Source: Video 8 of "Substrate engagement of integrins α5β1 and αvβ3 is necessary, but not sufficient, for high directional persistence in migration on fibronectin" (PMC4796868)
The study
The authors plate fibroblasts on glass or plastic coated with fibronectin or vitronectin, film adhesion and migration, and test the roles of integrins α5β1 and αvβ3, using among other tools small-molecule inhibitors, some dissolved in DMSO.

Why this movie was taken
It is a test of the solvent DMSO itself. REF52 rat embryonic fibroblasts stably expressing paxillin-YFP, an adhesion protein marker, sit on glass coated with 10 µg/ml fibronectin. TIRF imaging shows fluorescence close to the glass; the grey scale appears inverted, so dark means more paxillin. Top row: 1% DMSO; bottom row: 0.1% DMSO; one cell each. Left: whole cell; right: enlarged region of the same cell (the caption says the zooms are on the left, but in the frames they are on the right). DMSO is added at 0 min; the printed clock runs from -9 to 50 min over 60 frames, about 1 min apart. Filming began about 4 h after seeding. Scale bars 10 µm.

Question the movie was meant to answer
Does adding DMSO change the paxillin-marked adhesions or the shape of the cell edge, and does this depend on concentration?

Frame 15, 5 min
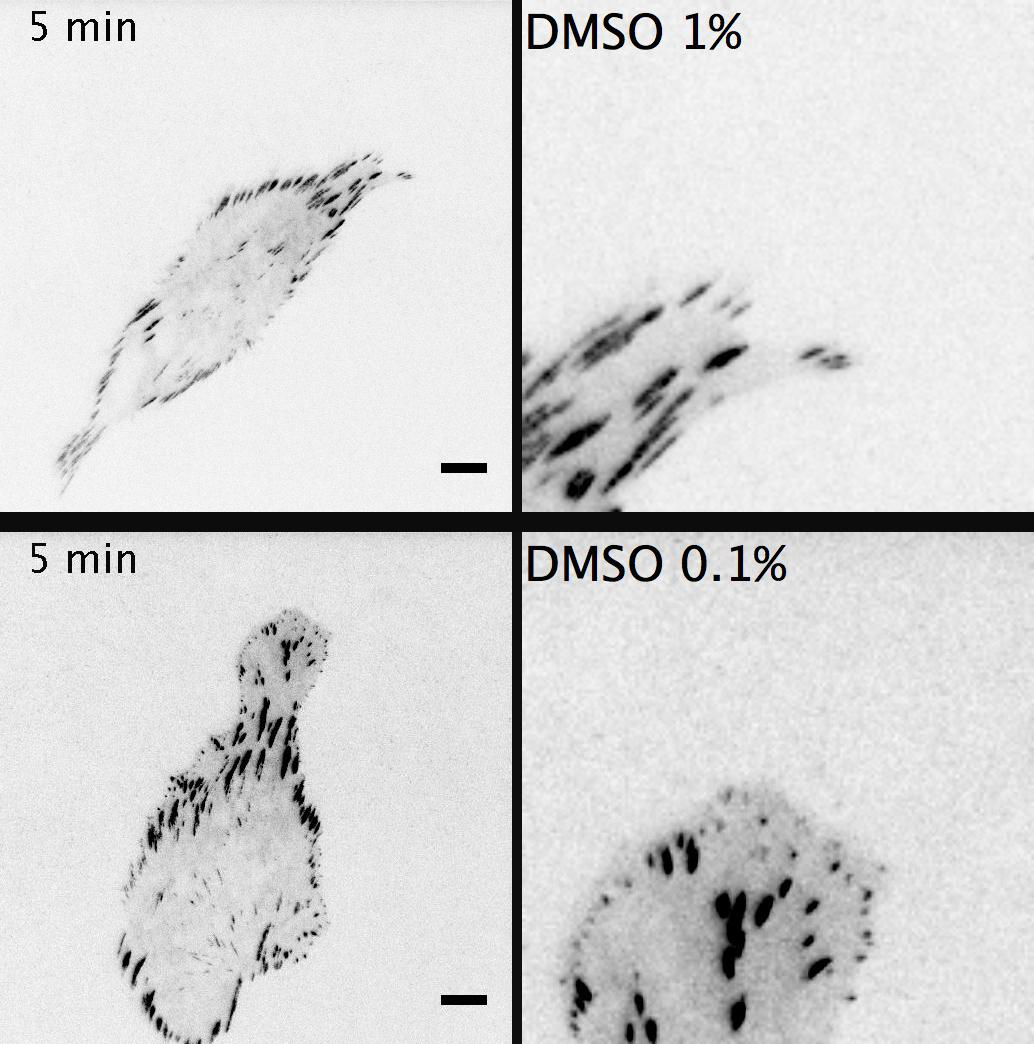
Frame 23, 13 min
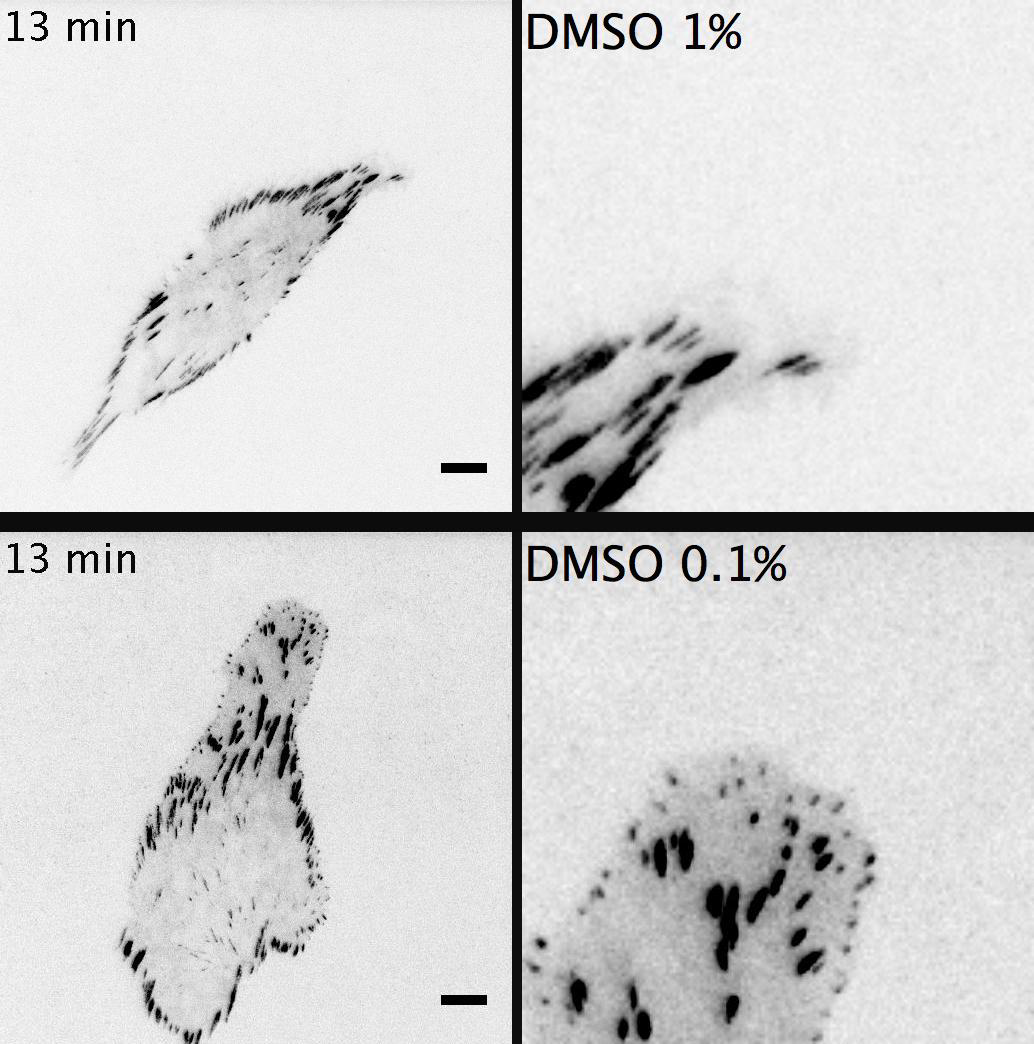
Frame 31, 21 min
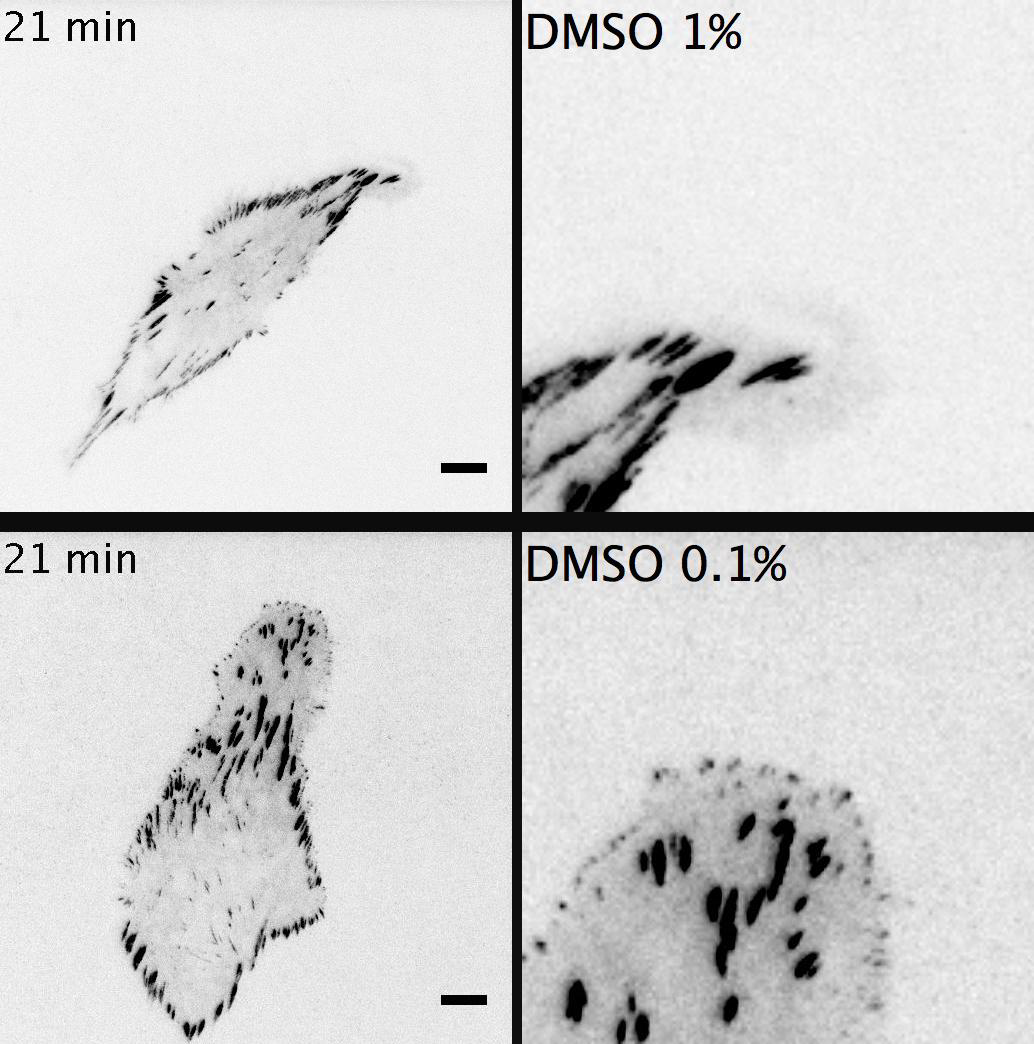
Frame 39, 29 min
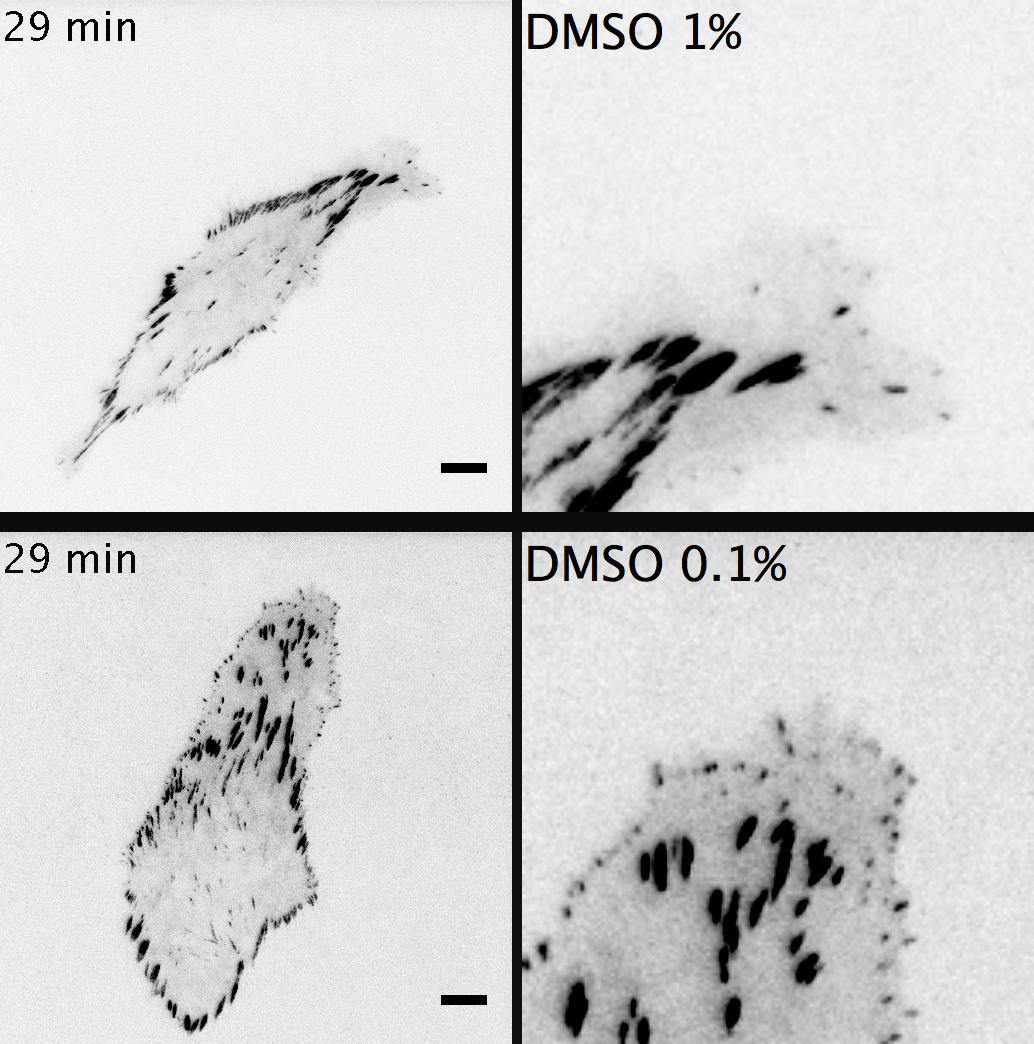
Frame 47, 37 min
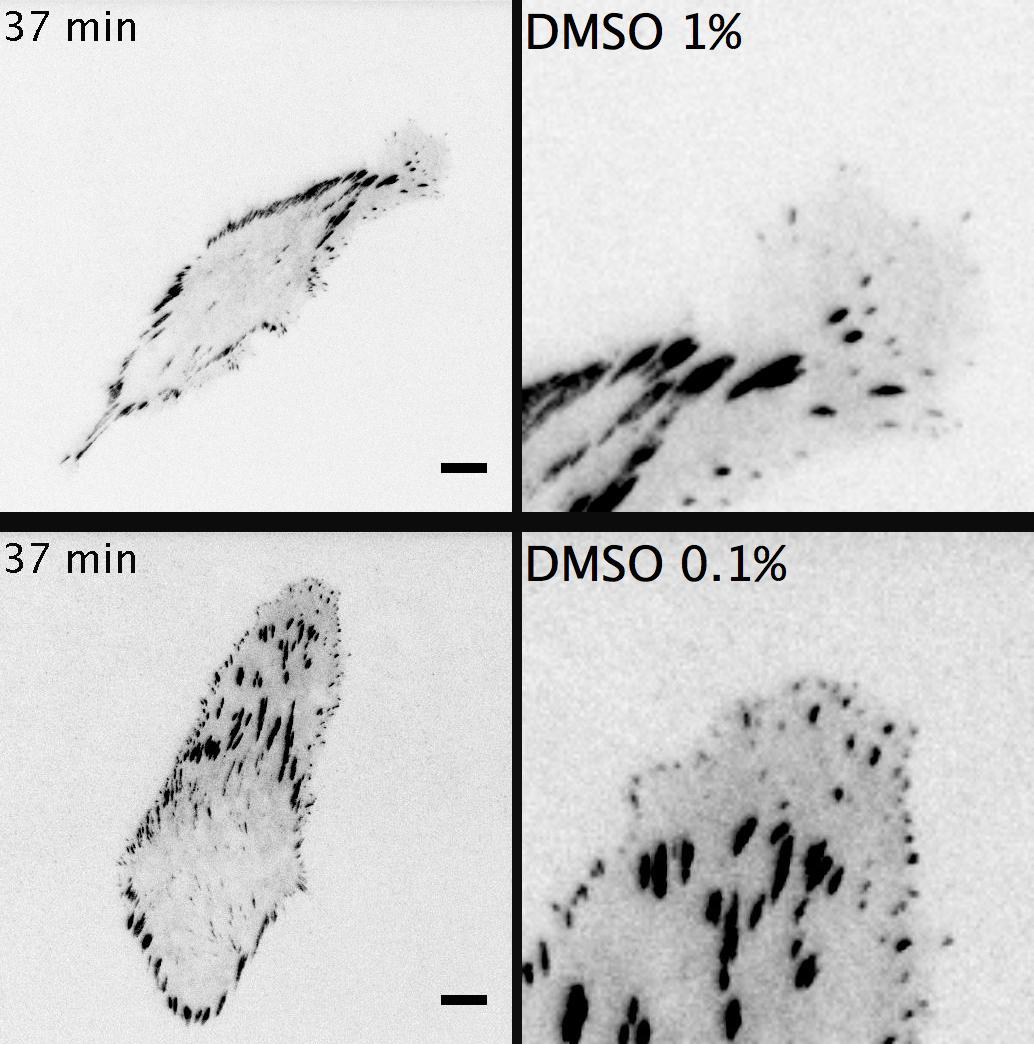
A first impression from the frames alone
Collapse and regrowth in continuous 1% DMSO, with paxillin refilling much earlier than edge recovery. Seen: the fan and small adhesions go within about 2 min and large adhesions dim by 4 min. Large adhesions then regain paxillin by about 9-10 min, while clear protrusion returns only near 20 min, and no washout is indicated. Known: DMSO and water exchange in suspended cells is over in minutes. Inference: a short osmotic phase is followed by slower adaptation of the protrusive machinery. A vehicle pulse would then be a hidden perturbation in the first minutes of any inhibitor movie that uses about 1% solvent.

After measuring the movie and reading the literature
Cell adhesions dim, then refill, in 1% DMSO
In the only cell filmed with 1% DMSO, the adhesion protein paxillin fell by over a third within four minutes and had mostly come back by ten minutes, while the cell outline kept shrinking for about sixteen minutes and strong protrusion at the front resumed only after about twenty.

The tests that would decide the mechanism are missing: no medium-only addition, no equi-osmolar control, no volume measurement and no second cell. What follows is seen in 1 of 1 cells at 1% DMSO, 0 of 1 at 0.1%, and 0 of 2 untreated cells measured.

A fibroblast crawling on fibronectin holds the glass through large focal adhesions and, under its front fan, through small nascent ones. In the 1% cell the summed adhesion signal was steady before addition, fell 37% by 4 min and reached 87% of its start by 10 min. The outline followed another course: it shrank 24% by 16 min, then grew. At the front, a faint veil near the noise level appeared around 10-13 min, and strong protrusion came at 20-21 min. So the first reader's order of events holds.

The dip is unlikely to be optical. Fine detail was as sharp at 4 min as before, while a synthetic blur strong enough to notice removed only 6% of the signal, and diffuse light in the body did not fall. Two small oddities, a drop in pixel noise and a diffuse jump in the 0-min frame, remain unexplained.

Several measurements limit the claim. The fan was already receding before addition, and the tail already fading. Many adhesions were saturated in the display, and tracked adhesions regained only about 80%. I first concluded that the whole rear failed to refill; that was too wide. The left cluster slides across its measuring box and looks dark again, so only the tail, 1 of 6 regions, clearly stays pale.

The osmotic idea is possible but not shown. With permeabilities from another cell type, 1% DMSO should shrink a cell by about 14%, with recovery in 1-3 min at 37 C or 2-7 min at room temperature. At 37 C that is over before the adhesion minimum, and in either case before the edge recovers. A direct DMSO effect, or local overdose during mixing, fits about as well. 'Adaptation' only renames the recovery.

The source paper already reports loss of nascent adhesions, retraction and later edge advance in this movie, shows lasting deficits in Fig S7, and warns about solvent controls. In what I read it does not mention the dimming and refill of large adhesions. Minutes-long recovery after hypertonic shock is also known (PMC10579240). What is left is a single-cell timing detail, of modest use as a caution about the first 20 min after adding about 1% solvent.

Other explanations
1. Direct chemical effect of DMSO with partial recovery, about 25%. For: dose difference; deficits after 1 h and reduced persistence in Fig S7. Against: most adhesion signal returns in 10 min with DMSO presumably still present. Untested.
2. Addition artefact (flow, cooling, local overdose of unmixed solvent), about 25%, can combine with others. For: no medium-only control; transient kinetics. Against: 0.1% addition gave no dip, but volume and mixing may have differed. Untested.
3. Spontaneous retraction and tail release in a migrating cell, about 7% as main cause. For: fan and tail were already declining. Against: abrupt synchronous dip not seen before addition, in the 0.1% cell, or in Video 5. Likely explains part of fan and tail loss.
4. Focus or TIRF illumination change, about 5%. For: an addition can disturb the stage; the loss is strongest at the rear; unexplained noise-term drop and 0-min diffuse jump. Against: sharpness and diffuse light preserved; outline really retracts. Slight lifting of adhesions from the glass cannot be excluded without a non-TIRF channel.
Percentages overlap because causes can combine.

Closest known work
Nearest: PMC4796868 (source; opened): reports collapse and later edge advance in this very movie. Left as new: the dimming and refill of large adhesions and their lead over edge recovery, in one cell. PMC10579240 (opened, passages): slightly adherent C2C12 in 500 mOsm shrink for about 116 s, traction peaks near 160 s, recovery over about 160-800 s. Same: minutes-scale shock and recovery. Differs: not DMSO, no paxillin or edge dynamics, traction rises. PMC5590898 (opened, passages): DMSO shrink-swell in suspended hMSC; no adhesions. PMC4713067 (abstract opening only): low Arp2/3 inhibitor caused transient lamellipodium retraction with full recovery in neurons; different agent. Ten title/abstract searches found no paper on paxillin dimming and refill after vehicle addition; that is weak evidence of absence.

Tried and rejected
A check printed nothing and was redone; a check was an empty test. Per-adhesion tracking is unreliable for recovery: saturated peaks and tracks that jump. Fixed regional boxes are unreliable after adhesions slide; my earlier statement that the whole rear never refills is withdrawn and limited to the tail. Frame registration is confounded by retraction. Rightmost edge position in the zoom was too noisy. The late zoom values are biased because the cell may enter the reference patch. The 0.1% zoom was not measured. Defocus and uniform illumination loss were tested and not supported.

